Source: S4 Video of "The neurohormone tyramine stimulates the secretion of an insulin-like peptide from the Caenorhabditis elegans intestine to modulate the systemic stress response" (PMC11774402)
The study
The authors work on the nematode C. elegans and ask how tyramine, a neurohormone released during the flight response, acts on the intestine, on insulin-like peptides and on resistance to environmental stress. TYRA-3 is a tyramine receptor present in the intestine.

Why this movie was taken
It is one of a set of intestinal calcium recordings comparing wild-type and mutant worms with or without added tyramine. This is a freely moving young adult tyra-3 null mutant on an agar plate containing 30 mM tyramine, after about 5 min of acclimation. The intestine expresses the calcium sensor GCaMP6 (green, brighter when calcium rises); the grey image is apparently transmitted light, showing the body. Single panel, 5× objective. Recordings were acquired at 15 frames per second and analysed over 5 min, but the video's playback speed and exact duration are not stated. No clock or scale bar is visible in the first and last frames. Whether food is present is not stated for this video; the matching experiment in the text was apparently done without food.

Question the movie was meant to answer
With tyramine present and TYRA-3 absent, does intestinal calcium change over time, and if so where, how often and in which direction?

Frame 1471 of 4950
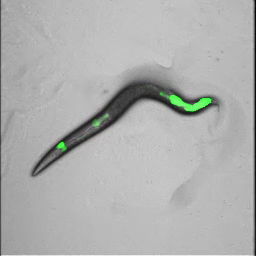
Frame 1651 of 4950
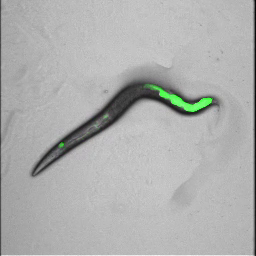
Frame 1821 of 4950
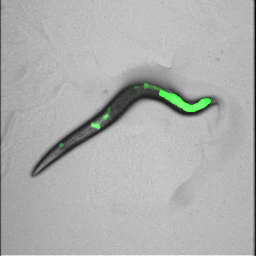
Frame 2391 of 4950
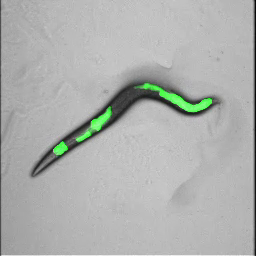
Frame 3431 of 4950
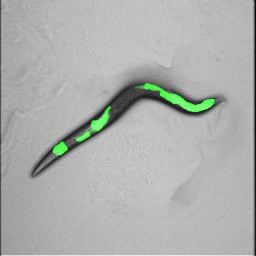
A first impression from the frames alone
The large-wave period stays constant while fewer small pulses reach the bend, suggesting a slow clock that does not count pulses. Seen: the eight large waves are 490 to 560 frames apart (mean about 529, spread about 5%), with no trend. On the bend line of the kymograph (times read by eye), three small pulses precede the large wave near 1876 (about 1500, 1612 and 1752). About two precede the next three, one clear and one very faint precede the wave near 3939, and only one (about 4323) precedes the wave near 4463. The silent gap at the bend after a large wave grows from roughly 190 to 215 frames early to roughly 370 to 385 late. This refines my summary, which found no trend in the pause when rises at the edge of the posterior block were counted. Inference: if small pulses loaded the front gut one by one, losing pulses should delay the large wave, yet it keeps time. The large wave may follow its own refilling or IP3 clock in the anterior or posterior cells, with bend pulses as a weakly coupled faster oscillator. The change in reach may come from lower bend excitability, fasting, continued tyramine exposure or bleaching.

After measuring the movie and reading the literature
Big gut calcium waves may ride faster beats
In one tyramine-treated worm lacking a tyramine receptor, large gut calcium waves come about every 35 seconds even as the smaller pulses between them stop reaching the mid-gut, but most of those pulses carry on just behind, so the movie does not show a separate clock; whether the large wave is one beat of the faster 9-second rhythm remains open.

The nematode gut normally fires one large calcium wave per defecation cycle. In this tyra-3 mutant on tyramine, smaller pulses appear between large waves. The first reader saw fewer of them reach the body bend while the large wave kept time, and inferred a slow clock that does not count pulses. The tests that would settle this, on unsaturated traces from many animals, could not be run.

The visible pattern is mostly there. Eight large waves recur every 531 +/- 24 frames, about 35 s, without trend. After straightening removes drift, pulses at the far bend become fewer and fainter, though the exact counts depend on row and threshold.

Most pulses are not lost, however. At the margin of the bright posterior block there are three pulses in each of the first two cycles and two in each of the next five, and the pause after a large wave shows no significant trend. Late pulses near 3637 and 4150 start there and die before the far bend. Reach changes more than number.

Is the large wave simply the next beat? The evidence is divided. Small pulses are 134 +/- 11 frames apart, and the bend peak of the large wave follows the last by 138 +/- 27, with 5 of 7 on the beat. But measured to the onset in the front gut the interval spreads from 61 to 167, and only 3 of 7 fit. I chose the bend peaks by hand, which favours regularity.

The wild-type movie on tyramine without food gives one useful comparison. Its period is about 399 frames in three cycles with one small pulse and 518 in five cycles with two, a step of about one beat. There too the first pulse fades. This is a single switch in one worm, one onset is uncertain, and the period drifts by 54 frames at constant count. In the main movie, losing one pulse shortened the period by only 14 to 48 frames, so a strict counter is not supported, and an independent clock is not refuted.

The overlay is clipped at both ends, so display threshold or bleaching could explain some of the fading. Mechanism and any role of TYRA-3 are untested.

The source paper plots what appears to be this animal in Fig 5B with the small streaks visible, but scores rhythmic and high-frequency patterns as alternatives. The nearest outside paper opened describes small fast peaks in channel mutants. What is left as new is modest: a possible relation between the two rhythms, seen in two worms, worth testing on the deposited traces.

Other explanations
1. Independent slow clock with weakly coupled bend pulses (first reader). For: period nearly unchanged when margin count drops 3 to 2 (one step); loose anterior timing, 61-167 frames. Against: pulses mostly not lost at the source side (2 in 5 of 5 later cycles); S3 period steps by about one beat. Not refuted. 0.3.

2. Strict counter with fixed number of pulses. For: S3 step. Against: count varies within each worm; main period shifts by only 14-48 of the 134 frames predicted. 0.1.

3. Mixed cause: two coupled oscillators that reset each other after each wave. Fits the fixed post-wave pause and variable lock; cannot be separated from the best explanation on seven cycles. 0.1.

On the fading alone: display threshold or bleaching. The overlay is clipped; lowering prominence to 2 recovers no extra late far-bend pulse in cycles 5-7, but Fig 5B shows faint streaks there late. Cannot be excluded. Body drift past a fixed line: trend survives head-anchored straightening, rejected as main cause.

Forward spread that fails is not a full account: in cycle 2 the far bend rises 4-17 frames before the near bend; in cycle 4 they are nearly together (-1 to 4); from cycle 5 it rises after, by 5-53 (sampling 9 frames), so the leading site moves.

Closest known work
PMC11774402 (opened), the source, is nearest: same pattern plotted in Fig 5B. Left as new: relating the small pulses to the large wave, and the fading reach; both rest on two worms.
PMC9374441 (passages opened): nearest outside paper; some recordings of worms with impaired FLR-1 channel function show regular smaller calcium peaks under 17 s apart. Differs: no tyramine, not nested inside large waves.
PMC4657007 (passages opened): calcium-driven defecation cycle with a minor backward-motion peak about 8-10 s before the main event. Differs: locomotion, not calcium pulses.
PMC2409367 and PMC5736584 (search openings only, not opened): rhythm of the defecation oscillator; gut pacemaker electrophysiology in another nematode.

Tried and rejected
Fixed boxes across the body jump near frames 892-928 (replaced by straightening). Automatic half-rise detection at rows 105-109 gave spurious early beats; its count-period correlation (rho 0.12, p = 0.80) does not support counting and is reported but not relied on. Posterior block counts: saturated. S1: moving worm, head-tail flip near 3600, noisy peaks. S5: only two waves. Lags of 72 and -132 frames in a check are mismatched peaks. S3 frames 1828-1855, 2314 and 2728 failed segmentation and were interpolated, so its fourth onset is uncertain by about 30 frames and so are the two periods beside it; one S3 row set (118-121) counts three pulses in cycle 7. Phase-randomisation and raw-trace tests were not run.

